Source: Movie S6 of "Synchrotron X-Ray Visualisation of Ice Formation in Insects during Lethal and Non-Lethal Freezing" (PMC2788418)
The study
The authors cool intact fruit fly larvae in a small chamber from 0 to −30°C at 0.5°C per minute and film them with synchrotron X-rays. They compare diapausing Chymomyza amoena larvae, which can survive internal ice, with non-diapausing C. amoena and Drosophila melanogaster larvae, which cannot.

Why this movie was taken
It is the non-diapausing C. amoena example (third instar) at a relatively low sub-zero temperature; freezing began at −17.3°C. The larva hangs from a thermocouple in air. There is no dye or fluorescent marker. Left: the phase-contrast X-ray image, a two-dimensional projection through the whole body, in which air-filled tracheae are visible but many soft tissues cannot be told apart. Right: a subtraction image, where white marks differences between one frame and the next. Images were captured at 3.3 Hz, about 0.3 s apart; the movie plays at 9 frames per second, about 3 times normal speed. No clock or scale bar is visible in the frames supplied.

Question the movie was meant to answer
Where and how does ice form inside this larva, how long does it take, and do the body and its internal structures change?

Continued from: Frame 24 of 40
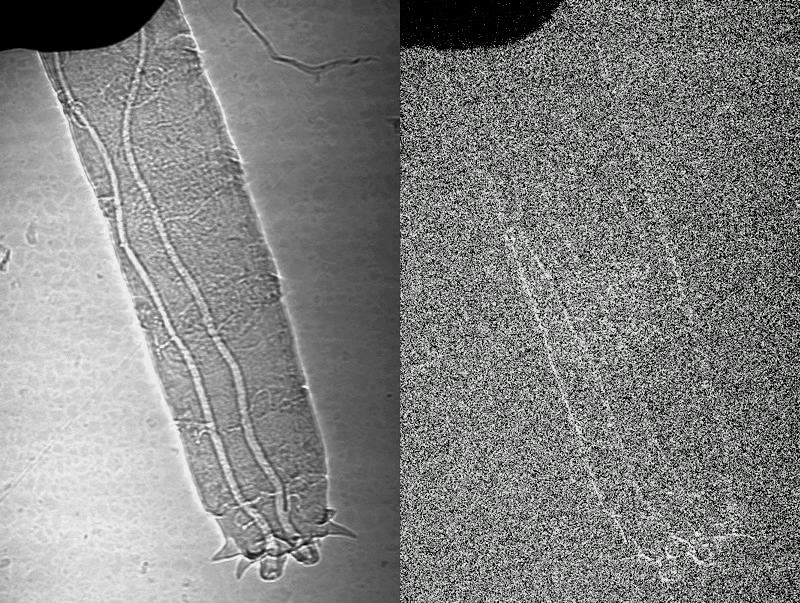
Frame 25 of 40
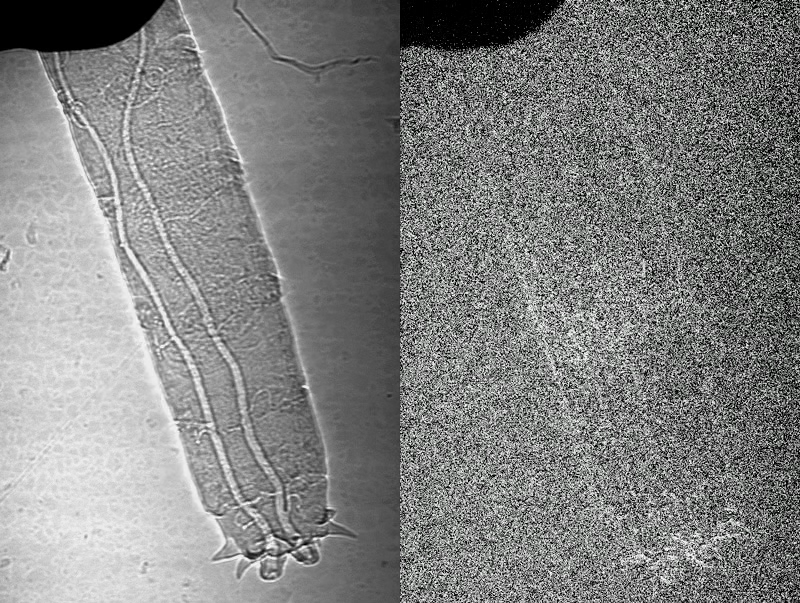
The freezing zone moves past mid-body, now mostly around the two trunks. A patch of speckle spans the tissue beside and between them, and within 0.3 seconds the quiet region behind it advances by about another quarter of a body width. Earlier the change was strongest between the inner trunk and the far wall, so ice probably travels along several paths between organs, which overlap in projection, and reaches a given level on one side before the other.

The far wall is now nearly quiet. The nearer wall leaves a short edge beside the patch and weaker traces farther back, so swelling and the slight swing of the hind end continue more gently on that side. The grain left behind the patch persists, which fits ice remaining in place, although slow thickening there would be hard to see.

The tail keeps shifting: spiracles and spines leave edges lying mostly across the body axis, as expected from slow lengthening. The trunks remain air-filled and unbroken.

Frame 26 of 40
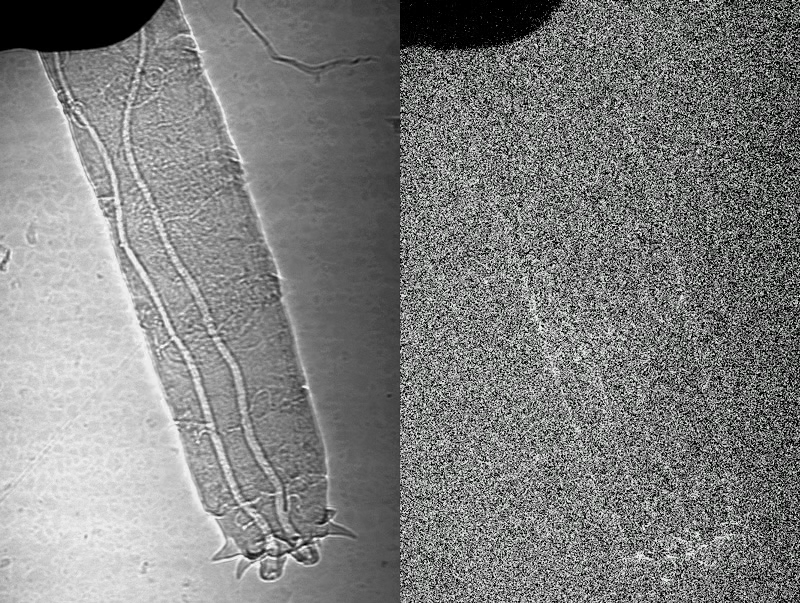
The freezing zone is fading as it creeps past mid-body, so visible internal change is probably running down. The speckle around the trunks is a little farther tailward than 0.3 seconds ago, but only about half as strong. Everything between it and the mount is quiet and keeps its grain, so the front half has probably passed its fastest freezing.

The body wall continues to adjust. The nearer wall leaves a broken edge from about mid-body back, reaching farther toward the tail than before, and a short length of the neighbouring trunk shifts beside it. The far wall shows only doubtful traces. The two walls are still parting slowly at and beyond mid-body, while the hind end drifts toward the trunk-side flank, so the one-sided edges do not mean that only one side swells.

The tail's movement is weaker, reduced mainly to a thin row of edges across the spines and spiracles. Freezing here is drawn out: about 4.5 seconds after the first jolt, the body is still adjusting. The trunks remain air-filled and unbroken.

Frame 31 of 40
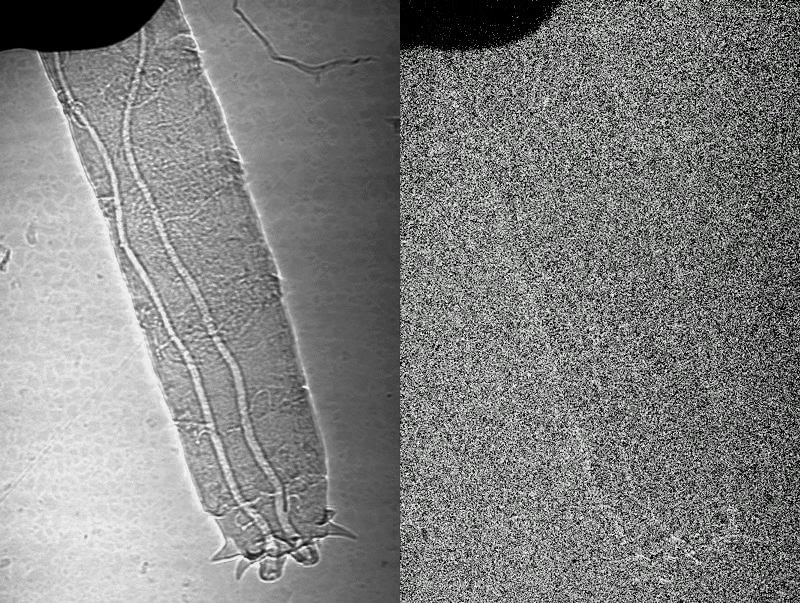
The larva's visible freezing activity dies away, with the last internal change a little past mid-body and the last movement toward the tail. Over the first 0.6 seconds, weak speckle around the trunks lingers about 60% of the way from the mount to the tail and then fades. No comparable patch crosses the hind part of the body. The tissue there keeps more of its original smooth texture, while tissue in front of the last speckle stays coarsely granular. Ice behind may be finer, less abundant or too slow to register, and the tissue may still hold unfrozen water.

The walls go on parting slowly, now mostly in the hind half, by about another 0.3% of body width. The wall nearer the trunks shifts along a stretch that works back toward the tail while the far wall stays almost quiet, as the hind end drifts toward the trunk-side flank. Movement of the spines and spiracles declines with it.

About 6 seconds after the first jolt, the fastest expansion is probably ending. Released heat should have warmed the tissue, leaving further ice to grow at the pace of heat loss. Quiet therefore does not mean fully frozen. The trunks remain air-filled and unbroken, so their patency reveals little about whether surrounding cells are injured.

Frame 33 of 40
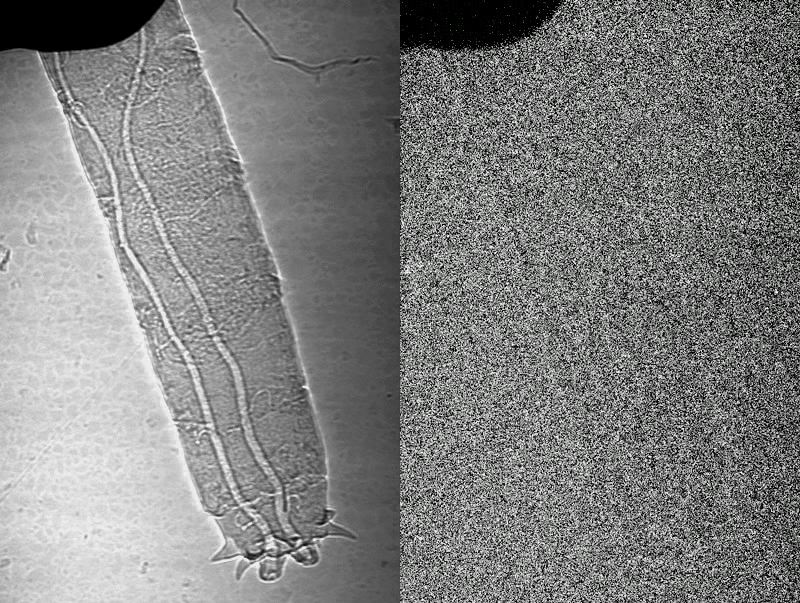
The larva falls quiet, so the rapid phase of freezing that could be followed here has probably run its course, about 6.5 seconds after the first jolt. The spines and spiracles, the last parts still shifting, leave only faint traces after 0.3 seconds and none above noise by the end. A small fleck between the inner trunk and far wall appears once near mid-body and is gone in the next frame, so it is not evidence of new ice.

The body keeps its new shape without a visible recoil, as expected if ice now holds the tissues in place, though a relaxed body at rest would look equally still. In other freezing insects, growing ice excludes solutes, so the remaining liquid hemolymph becomes more concentrated and draws water out of cells. That slower, potentially damaging phase may be under way here, but this contrast cannot show it. The trunks remain air-filled and unbroken.

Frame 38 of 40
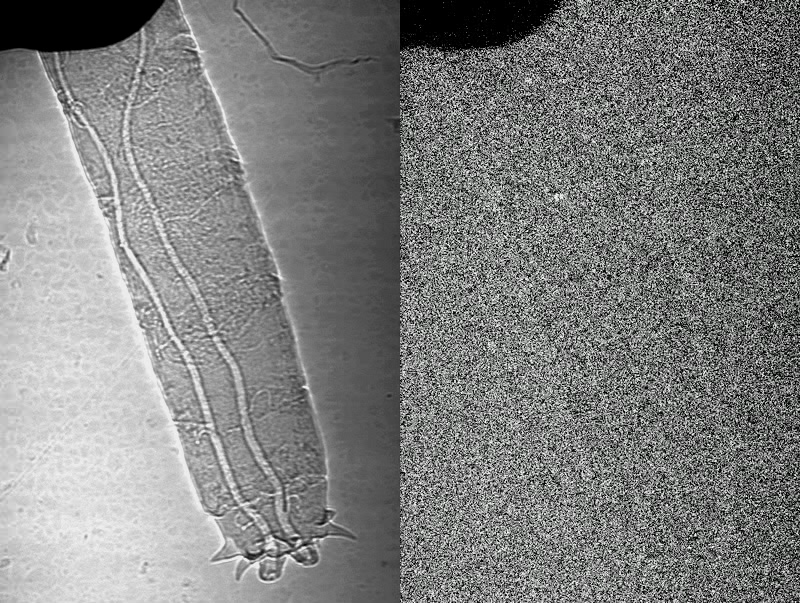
The larva stays mechanically still for another 1.5 seconds, which supports the view that its fast freezing phase is over, about 8 seconds after the first jolt. The body wall, trunks, spiracles and spines hold position, and no difference edge returns along the flanks or tail, where swelling and slow drift continued for several seconds. The granular texture of the front half does not revert, as expected if ice is now held in place there.

A small fleck appears beside the inner trunk in the front half in the last frame. It is brighter than the surrounding noise, but neighbouring wall and trunk do not move with it. It could be a tiny local readjustment of ice or tissue. A similar fleck appeared before the jolt, when nothing else was changing, so such flecks are not a specific sign of freezing.

If released heat warmed the tissue, remaining water should now be freezing only as fast as heat escapes, too gradually for differences taken 0.3 seconds apart. The larva may therefore still be gaining ice while looking inert. The trunks remain air-filled and unbroken, so gross structure outlasts the rapid phase, whatever has happened to the cells.

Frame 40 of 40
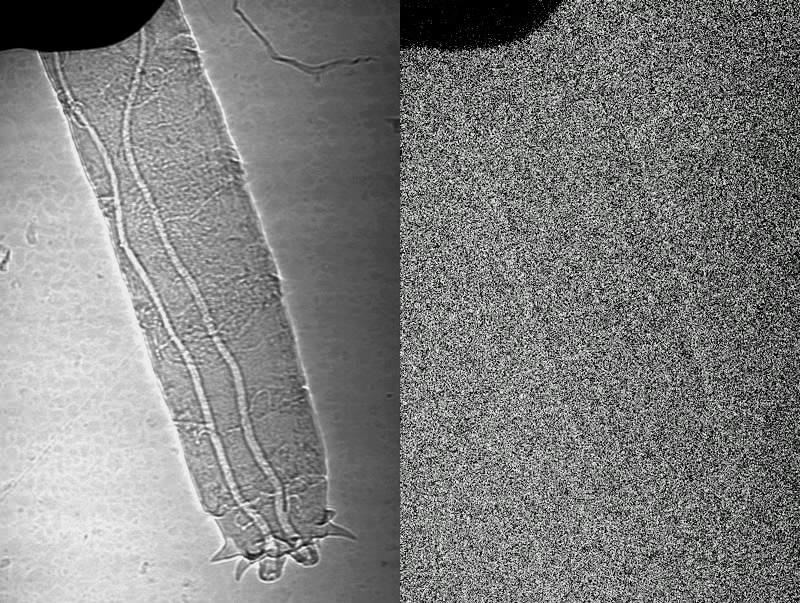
The larva stays still for the last 0.6 seconds, so its rapid freezing phase is probably over, nearly 9 seconds after the first jolt. The fleck beside the inner trunk is gone in the next frame. A fainter one at that trunk near the mount lasts two frames, then vanishes. Neither spreads or moves the wall, so neither marks renewed ice growth.

Taken together, the movie shows a sudden stretching and widening of the whole visible body within about 0.6 seconds, then a zone of internal change that moves away from the mount for about 4 seconds, at roughly half a body width per second, and fades past mid-body. The tissue it crosses turns granular and stays so. The walls part smoothly from the mount backward, and the larva ends about 2 to 3% wider, with its tail about 1% of the visible length farther out. Ice spreading and thickening in hemolymph and soft tissue explains this best, but the starting site is hidden and no individual organ was seen to freeze.

The trunks end air-filled and unbroken. Since this non-diapausing larva is not expected to survive, lethal injury is probably cellular, below what this contrast can show, and may develop as slower freezing continues.

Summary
A supercooled insect holds liquid water below its melting point until nucleation, after which ice can spread through the open hemolymph space around its organs. For about 3 s this larva is motionless, probably in chill coma. At about 3 s (frames 11–12) the whole visible body stretches and widens, and the tail is pushed away from the mount. Expansion explains this better than a rigid swing or a contraction. A zone of internal change then gathers near the mount, moves tailward from about 4.5 s (frames 16–17) at roughly half a body width per second, passes mid-body by about 7 s and fades about 60% of the way to the tail by about 8 s (frame 28). The body walls part smoothly, from the mount backward, until about 10 s, and the larva then stays still to the end, near 12 s.

Soft tissue that began fairly smooth turns granular where the zone passes, and its texture stops changing in the same order. Passing displacement would not leave this, so ice is the best explanation. Released heat probably slowed later growth, so freezing may continue unseen.

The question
Partly answered. Ice most likely spreads or thickens through hemolymph and soft tissue away from the mount, as the moving zone (frames 16–27) and lasting granularity (frames 19, 25 and 40, against frame 1) show. The starting site may lie behind the mount, no sharp leading edge is seen, and projection hides which organs or cells freeze. The hind part never shows a comparable zone. Visible activity lasts about 6–7 s (frames 11–33); total freezing time is unknown. The body changes modestly: it ends about 2–3% wider, and the tail about 1% of the visible length farther out, much of that in the first 0.6 s. The main tracheae stay air-filled and unbroken, with no measurable narrowing of the inner trunk. Survival and lethal injury are not shown.

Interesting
1. Freezing seems to have two stages: a jolt within two frames, then a slow zone. Supercooled water drops do this, with a brief burst of dendrites that warms the drop, followed by a slower front limited by heat loss (PMC12289212). Moderate confidence here. The paper's movies of a diapausing C. amoena frozen at −16.5°C and a Drosophila larva frozen at −21.6°C also show a jolt and then activity withdrawing from the mount, in the Drosophila larva toward both ends. The direction may therefore reflect heat drawn into the thermocouple, or nucleation near it, more than head-to-tail anatomy. Nor does the pattern itself mark lethality. Mounting larvae by the tail, with fine thermocouples at both ends, would test this.

2. Many fine tracheal branches in the front half become hard to trace as tissue turns granular, while trunks persist. Ice texture may mask them, or fluid may enter or ice compress them. Fading is fairly certain, its cause unknown. Tomography before and after freezing, then after thawing, would distinguish these.

3. Widening follows the zone down the body, and each level settles once the zone has passed. If depth grew as much as width, volume rose by roughly 5%, a large share of what freezing most body water would add. High confidence in widening, low in volume, since only one projection is seen. The one-sided wall edges arise because the hind end swings back toward the trunk-side flank while it widens. Imaging from two angles would give true volume.

